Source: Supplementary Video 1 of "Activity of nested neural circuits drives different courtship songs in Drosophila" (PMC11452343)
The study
The authors use two-photon calcium imaging in tethered adult male Drosophila melanogaster to record neurons of the ventral nerve cord (VNC) and brain during courtship song, which has two main types, pulse and sine, produced by wing vibration.

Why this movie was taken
It is one example trial from the dPR1 neurons, a pair of VNC neurons. They express the calcium indicator jGCaMP7f (split-Gal4). The light-gated channel CsChrimson is expressed in other neurons by a LexA 'song driver' (R22D03); red light (10 s, constant power) is used to prompt singing. Top left: bottom view of the fly (image left is the fly's right). Bottom left: microphone signal for the right wing. Top right: ΔF/F of dPR1 neurite, averaged across z-planes, shown in red on black (image left is VNC left). Bottom right: schematic labelled 'dPR1 > GCaMP', white box marking the imaged volume. Red boxes mark optogenetic stimulation. Volumes were 10 planes, 4 µm apart, 7.1 per s. Printed clock: -2.00 to 12.96 s. No scale bar in the frames shown.

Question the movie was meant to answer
How, if at all, does the dPR1 calcium signal relate over time to the light stimulation, wing movement and sound?

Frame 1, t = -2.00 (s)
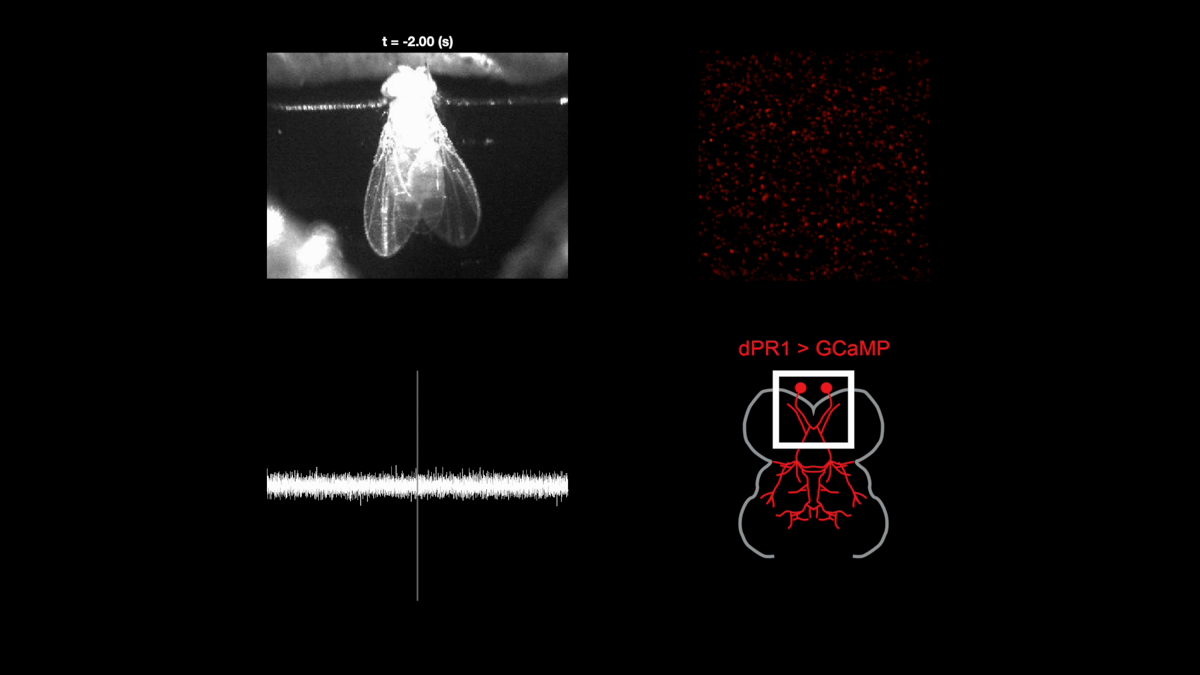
The male's ventral nerve cord holds the circuits that turn a command to court into song: the male normally extends a wing, and thoracic muscles vibrate it to make pulse or sine sound. dPR1 is a bilateral pair of neurons with cell bodies in the prothoracic cord. The schematic shows their neurites running back toward the posterior segments, where wing circuits lie. In earlier work, activating dPR1 evoked song-like wing movements, so these cells probably help drive or shape song. Here they are only being watched: jGCaMP7f reports their calcium, a slow proxy for spiking, while red light will excite other, CsChrimson-bearing neurons. The test is whether dPR1 activity follows the light itself, the wing movement, or particular stretches of sound.

Two seconds before time zero, with no stimulation box displayed, the song system is at rest. Both wings lie folded back along the abdomen, and the right-wing microphone records only a steady noise band with no pulse trains or sine bouts. dPR1 shows no detectable calcium rise, since the ΔF/F map contains scattered speckle without any neurite shape. Because ΔF/F measures change from baseline, the missing outline means no rise above baseline, not that the neurons are absent or completely silent.

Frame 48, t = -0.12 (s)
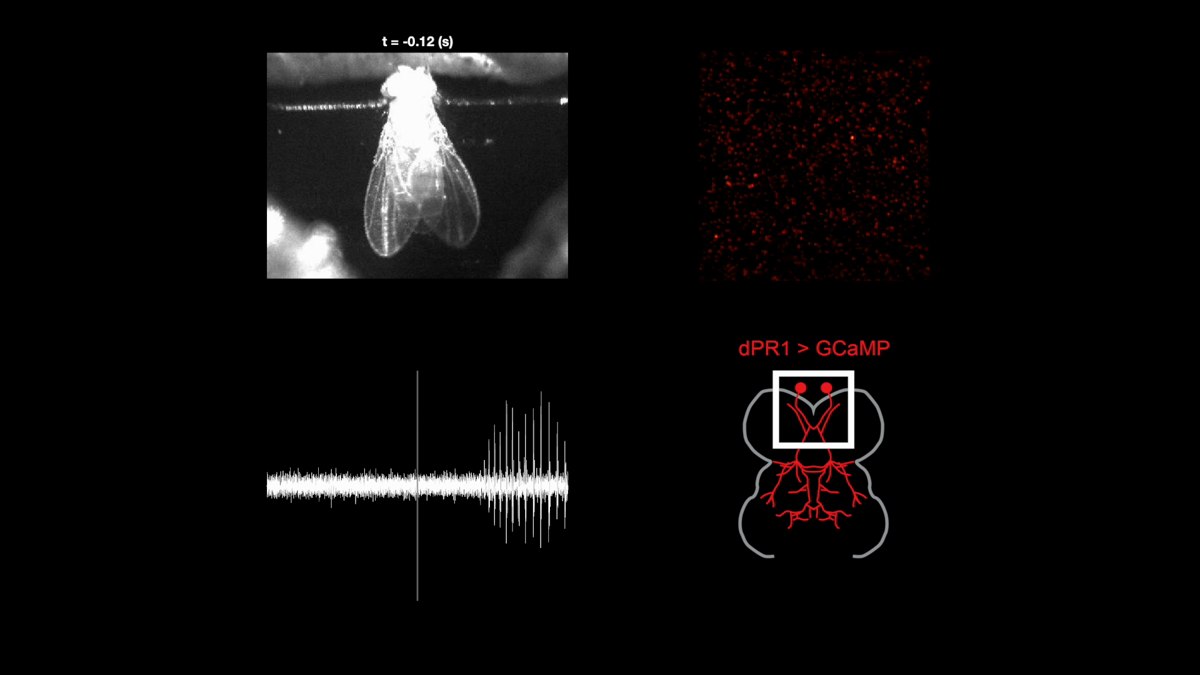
The song system is still at rest just before stimulation. Both wings stay folded, no stimulation box has appeared, and dPR1 shows only speckle in ΔF/F, so its calcium has not risen above baseline in anticipation of song.

The pulses now in the microphone trace are not yet being sung. The trace scrolls leftward past a central line that almost certainly marks the present, so the pulses to its right lie in the future, which fits the folded wings. From the scroll speed, the first pulse should come about 0.35 s from now, roughly 0.2 s after time zero. If light starts at zero, that delay would cover excitation of the CsChrimson neurons, recruitment of wing motor circuits and wing extension.

The spikes are discrete, growing at first and about 30–40 ms apart, matching the pulse song known for this species. The next frames should show whether dPR1 calcium rises with the light or with these pulses.

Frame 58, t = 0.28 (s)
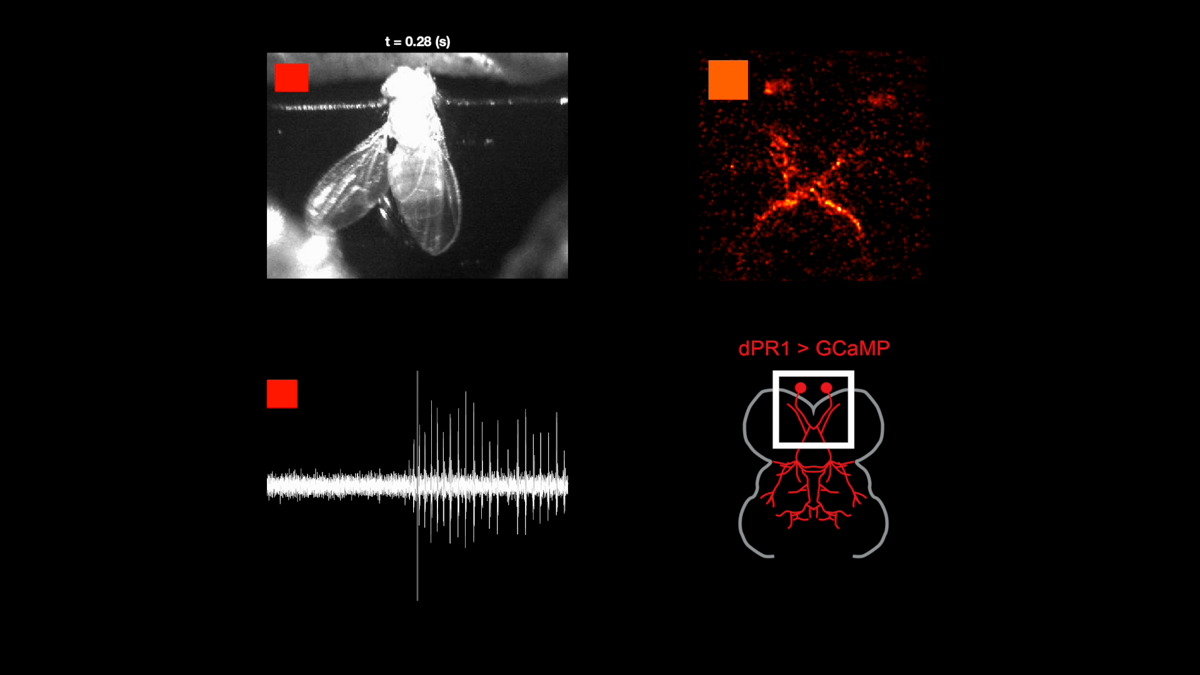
The song system switches on, and dPR1 rises with it. dPR1 is still flat in the calcium volume first shown at 0.00 s. In the next volume, first shown at 0.16 s, calcium has climbed in neurites on both sides of the cord and faintly in both cell bodies. The left wing is already shifting outward at 0.16 s. By 0.20 s the right wing has swung out and the left wing is moving back over the abdomen. A first tiny pulse crosses the present line near 0.21 s, and larger ones follow from about 0.26 s.

A neurite-shaped rise is not what stray light would produce, so dPR1 was probably recruited through the CsChrimson neurons. In other work dPR1 calcium closely follows activation of pIP10, a descending song neuron (PMC10600009). However, each volume takes about 0.14 s, so the calcium rise cannot be placed before the first wing movement.

The cell bodies are weaker than the neurites at 0.16 s and stand out by 0.28 s, as expected if insect spikes arise in neurites and the soma follows weakly. The left soma looks brighter at 0.28 s while the right wing sings, but one trial cannot establish a side bias. Light and pulse song still overlap, so a later pause or sine bout would separate them.

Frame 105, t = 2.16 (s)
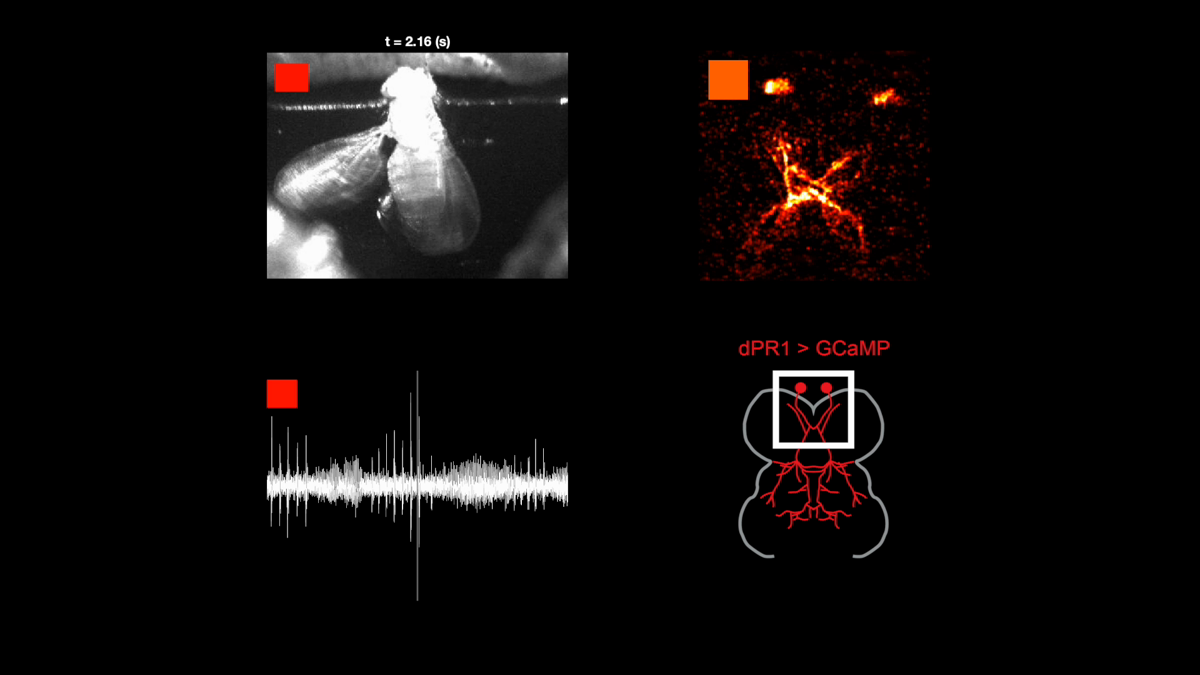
The male keeps singing under continuous light, and his song circuit now alternates modes. Discrete pulses continue to about 1.57 s, a dense hum resembling a short sine bout lasts roughly 0.2 s, and pulses resume near 1.92 s, with two of the largest crossing around the present. The fly's right wing swings out to nearly perpendicular by 1.20 s and is partly drawn back by 2.16 s, when the left wing is also blurred and displaced outward, so both wings' motor systems seem engaged.

dPR1 calcium builds through the long first pulse train rather than following individual pulses, and the cell bodies and midline crossing brighten until about 1.40 s. It then falls by about a quarter in the volume first shown at 1.68 s, as the hum begins. It is recovering at 1.84 s, just before pulses resume, and by 2.0–2.16 s it exceeds its earlier peak. The dip comes under unchanged light with the right wing still extended, so neither sustained CsChrimson drive nor extension alone explains it. Probably dPR1 fires less in sine, and slow calcium and indicator decay keeps a brief switch from emptying the signal. This is one short dip. A longer sine bout appears to lie just ahead, a stronger test.

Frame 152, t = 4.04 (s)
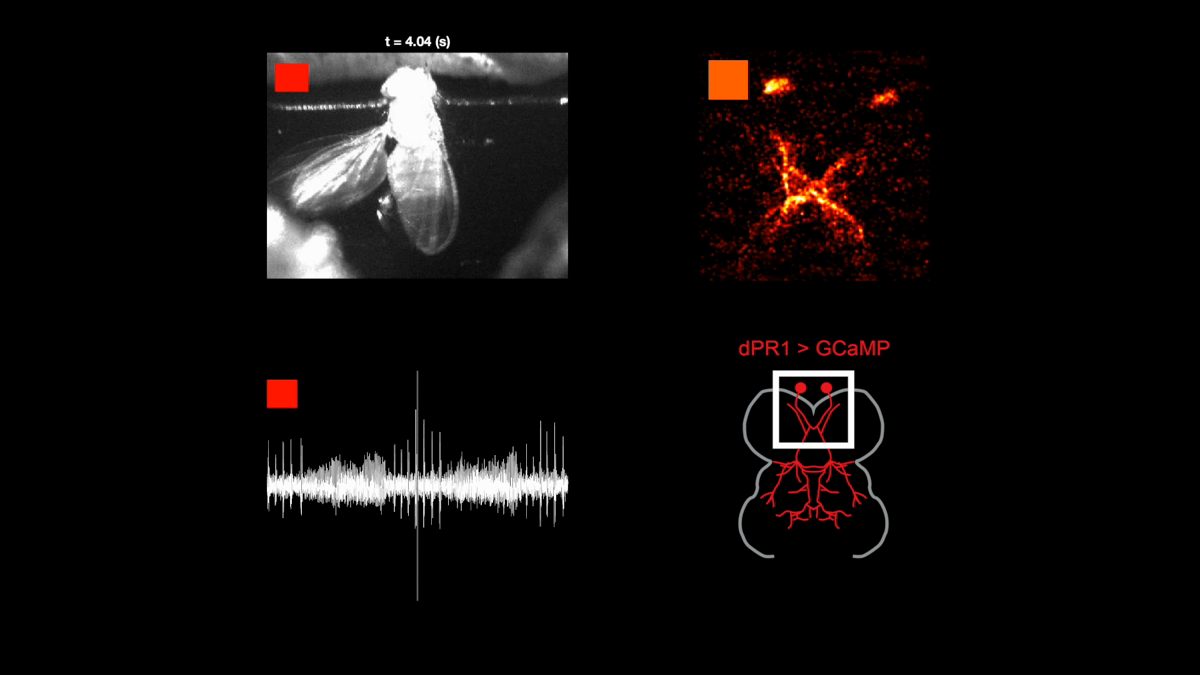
The male's song circuit now cycles between sine and pulse about every 0.65–0.7 s under constant light. Hums occupy the present line at 2.48, 3.12 and 3.72 s, with pulses at or beside it at 2.80, 3.40 and 4.04 s. The right wing blurs during the sampled hums, as continuous vibration would produce, but is sharper at 2.80 and 3.40 s, probably between pulses. It is swept back toward the abdomen with the large pulse at 4.04 s, while the left wing stays folded.

dPR1 follows this alternation. Its neurites are brighter around the pulse trains and dimmer in the hums, most clearly at 3.72 s, where they are about 40% below their 2.84 s level, and they have rebounded by 4.04 s. The match is not exact. In the short train near 3.25–3.43 s, calcium peaks as the first pulse arrives and is already falling by the last. Before the train at 3.92 s, it turns up at about 3.80 s, while the hum is still sounding. dPR1 therefore cannot simply be driven by pulse sound, although this lead is shorter than one imaging volume.

Steady light or sustained extension alone would not readily explain the dips. Probably dPR1 fires more during pulse, with slow calcium decay keeping it above baseline through sine, though weaker sine firing remains possible.

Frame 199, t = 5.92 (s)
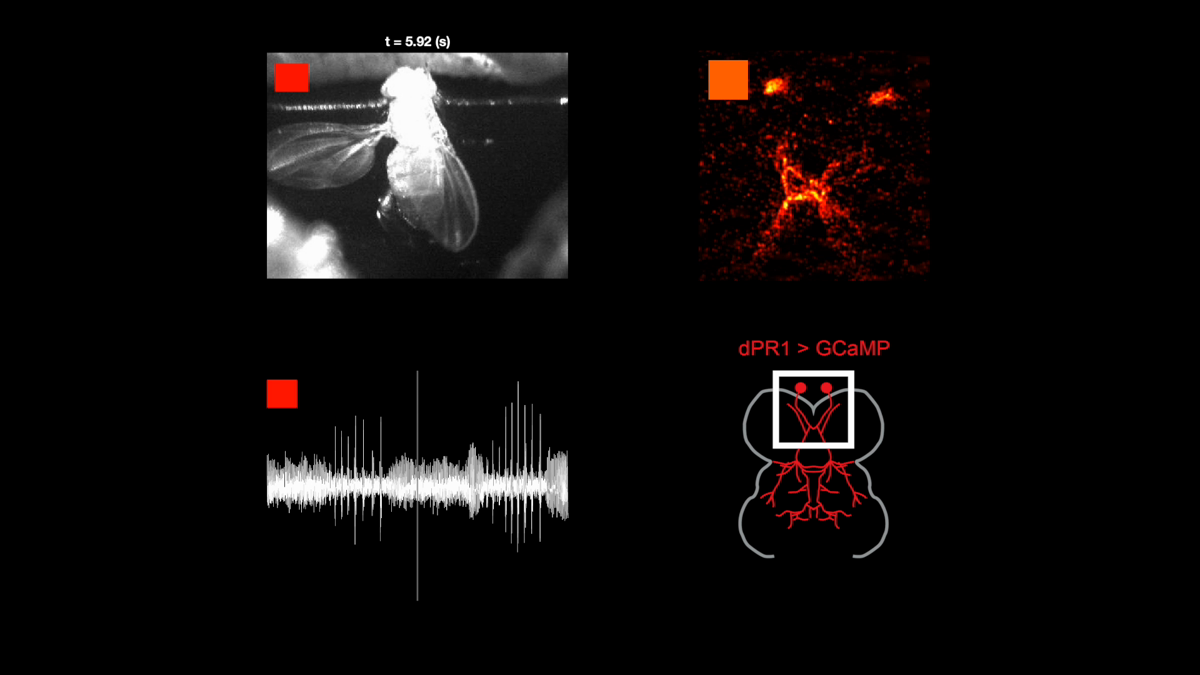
The song circuit keeps switching between pulse and sine under constant light, and dPR1 calcium repeatedly rises around pulse and sags in sine. Its neurites are bright within the pulse trains at 4.68 and 5.60 s and dimmer in the hums at 4.36, 5.28 and 5.92 s. The anterior and posterior branches on the right fade most, while the left posterior branch changes much less. At 4.96 s the signal is still fairly strong, but that hum has barely begun, as expected if calcium lags the mode switch. By 5.92 s, roughly 0.2 s after the last pulse, the network is clearly dimmer.

The recoveries start early. Calcium turns up in the volumes first shown at 4.52 and 5.36 s, about 0.1 s before the pulses near 4.62 and 5.48 s, while the hum is still sounding. This fits dPR1 being recruited as the circuit prepares to leave sine, though the lead is less than one imaging volume.

The wings argue against dPR1 simply reporting extension. The right wing is farthest forward, and blurred by vibration, in the hums when dPR1 is weaker, and is drawn back at 5.60 s when dPR1 is stronger. The left wing also shifts slightly outward in the later hums.

The cell bodies stay visible throughout, and the neurites never return to baseline, so slow decay and weak sine firing remain indistinguishable.

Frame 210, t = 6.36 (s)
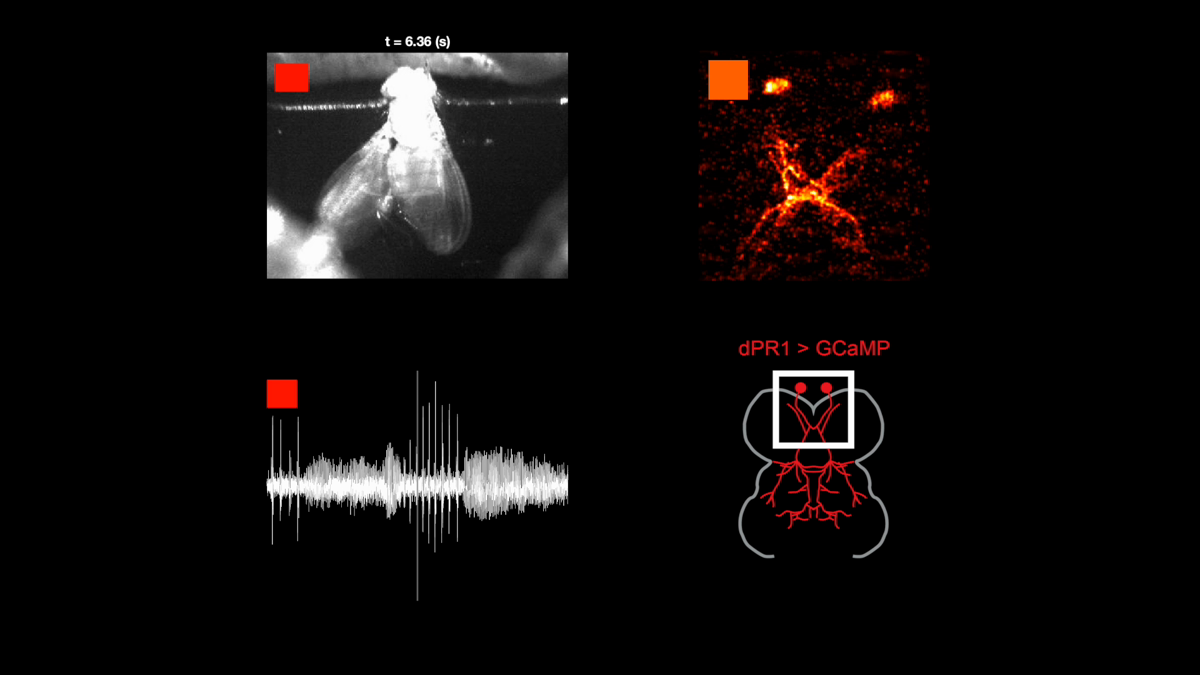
The song circuit sustains sine for about half a second, then switches back to pulse, and dPR1 activity recovers around the switch. During the hum, the posterior branches fade into the speckle by 6.08–6.16 s, while the midline crossing and left cell body stay visible. The hum swells briefly near 6.2 s and stops. The right wing, forward and blurred by vibration through most of the hum, starts to draw back at 6.24 s, within the swell, and is sharp in the short quiet gap at 6.28 s. By 6.36 s it has swept back toward the abdomen as pulses pass the present line.

dPR1 begins to recover in the volume first shown at 6.20 s, slightly before the first small pulses near 6.3 s, and both sides are clear at 6.36 s. As in the previous cycles, dPR1 may be recruited as the circuit prepares to switch, rather than responding to pulse sound. The wing retraction starts at almost the same moment, so a shared motor command is also possible. The lead is shorter than one 0.14 s imaging volume. Under unchanged light, the fall and recovery again point to pulse-preferring input or mode-specific inhibition gating dPR1.

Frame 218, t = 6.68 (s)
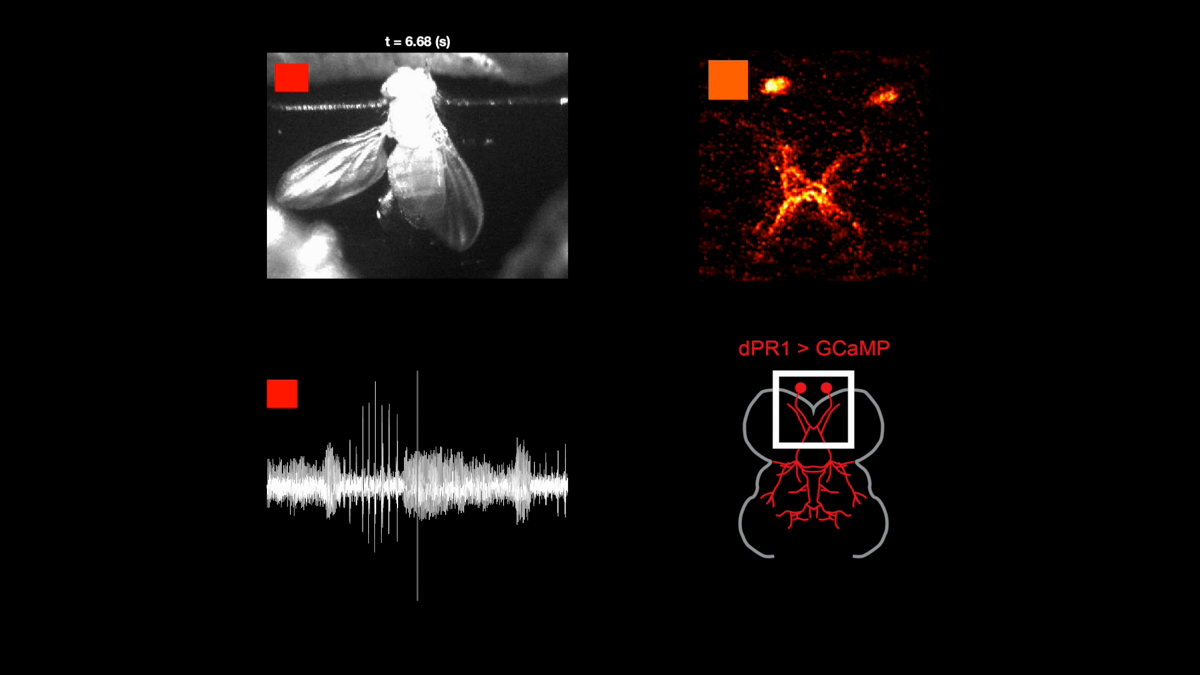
The song circuit completes a brief pulse train and switches back to sine, while dPR1 calcium holds through the pulses and then begins to recede. Pulses about 35 ms apart cross the present line until roughly 6.57 s, and the hum starts near 6.61 s. dPR1's branches stay clear on both sides through 6.56 s. By 6.64–6.68 s the anterior and posterior branches on the right thin, but the left posterior branch, midline crossing and cell bodies remain bright. The overall drop is only about a tenth, so this is just the start of the decline. It probably reflects less dPR1 spiking in sine, with residual calcium clearing first from the finest branches, although their weaker signal also sinks into noise sooner.

The right wing swings widely during the pulses, out by 6.52 s and partly back at 6.56 s, while dPR1 stays high, so dPR1 tracks song mode better than wing angle. The left wing also moves outward. The right wing looks sharp early in this hum, so blur is a less reliable marker of sine than my earlier notes implied.

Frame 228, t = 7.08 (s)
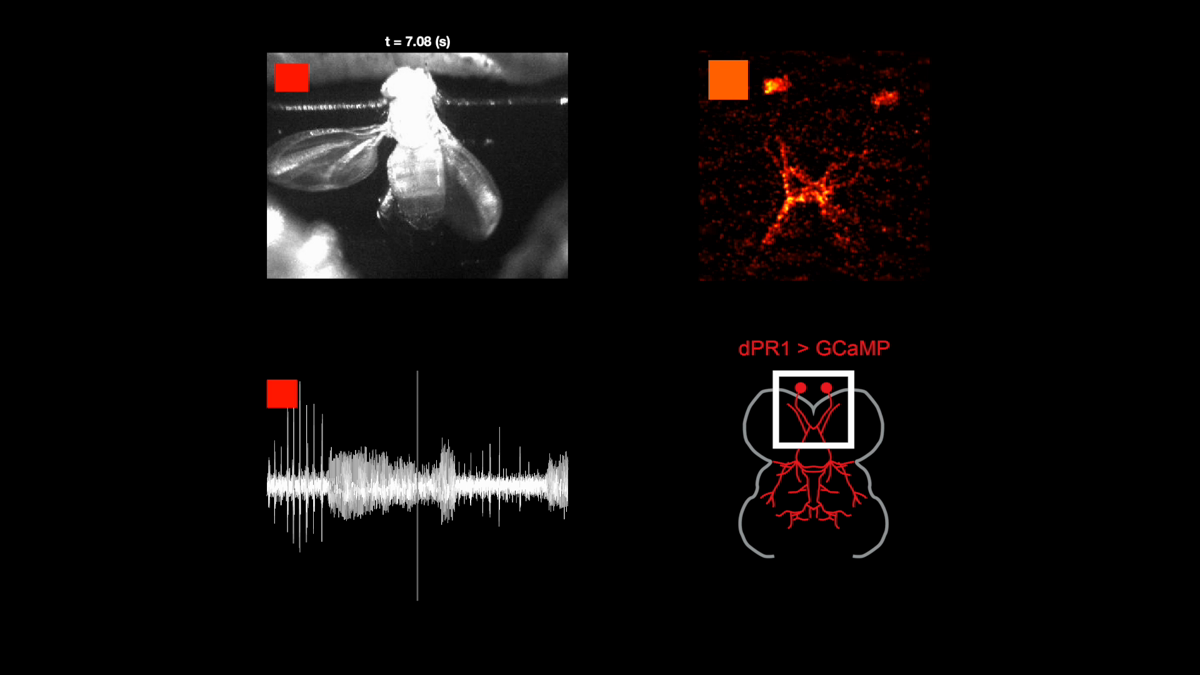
The song circuit holds sine throughout this interval, and dPR1 calcium keeps sinking slowly under unchanged light. The midline crossing and both cell bodies are dimmer by 7.08 s, and the posterior branch on the right has largely faded, while the neurites on the left remain traceable. A gradual fall over roughly half a second after the last pulse fits reduced dPR1 spiking followed by slow calcium and indicator decay. It does not rule out weak sine firing. The left posterior branch looks slightly clearer at the end, but that is within the flicker.

Meanwhile, the wing motor systems become more engaged. The right wing moves to nearly perpendicular, and the left wing swings well outward and blurs from about 7.00 s, as vibration would produce. The right-wing microphone's hum weakens, so the left wing may be taking over part of the sine, though its sound is not recorded here. Bilateral extension with falling calcium again argues against dPR1 encoding wing extension.

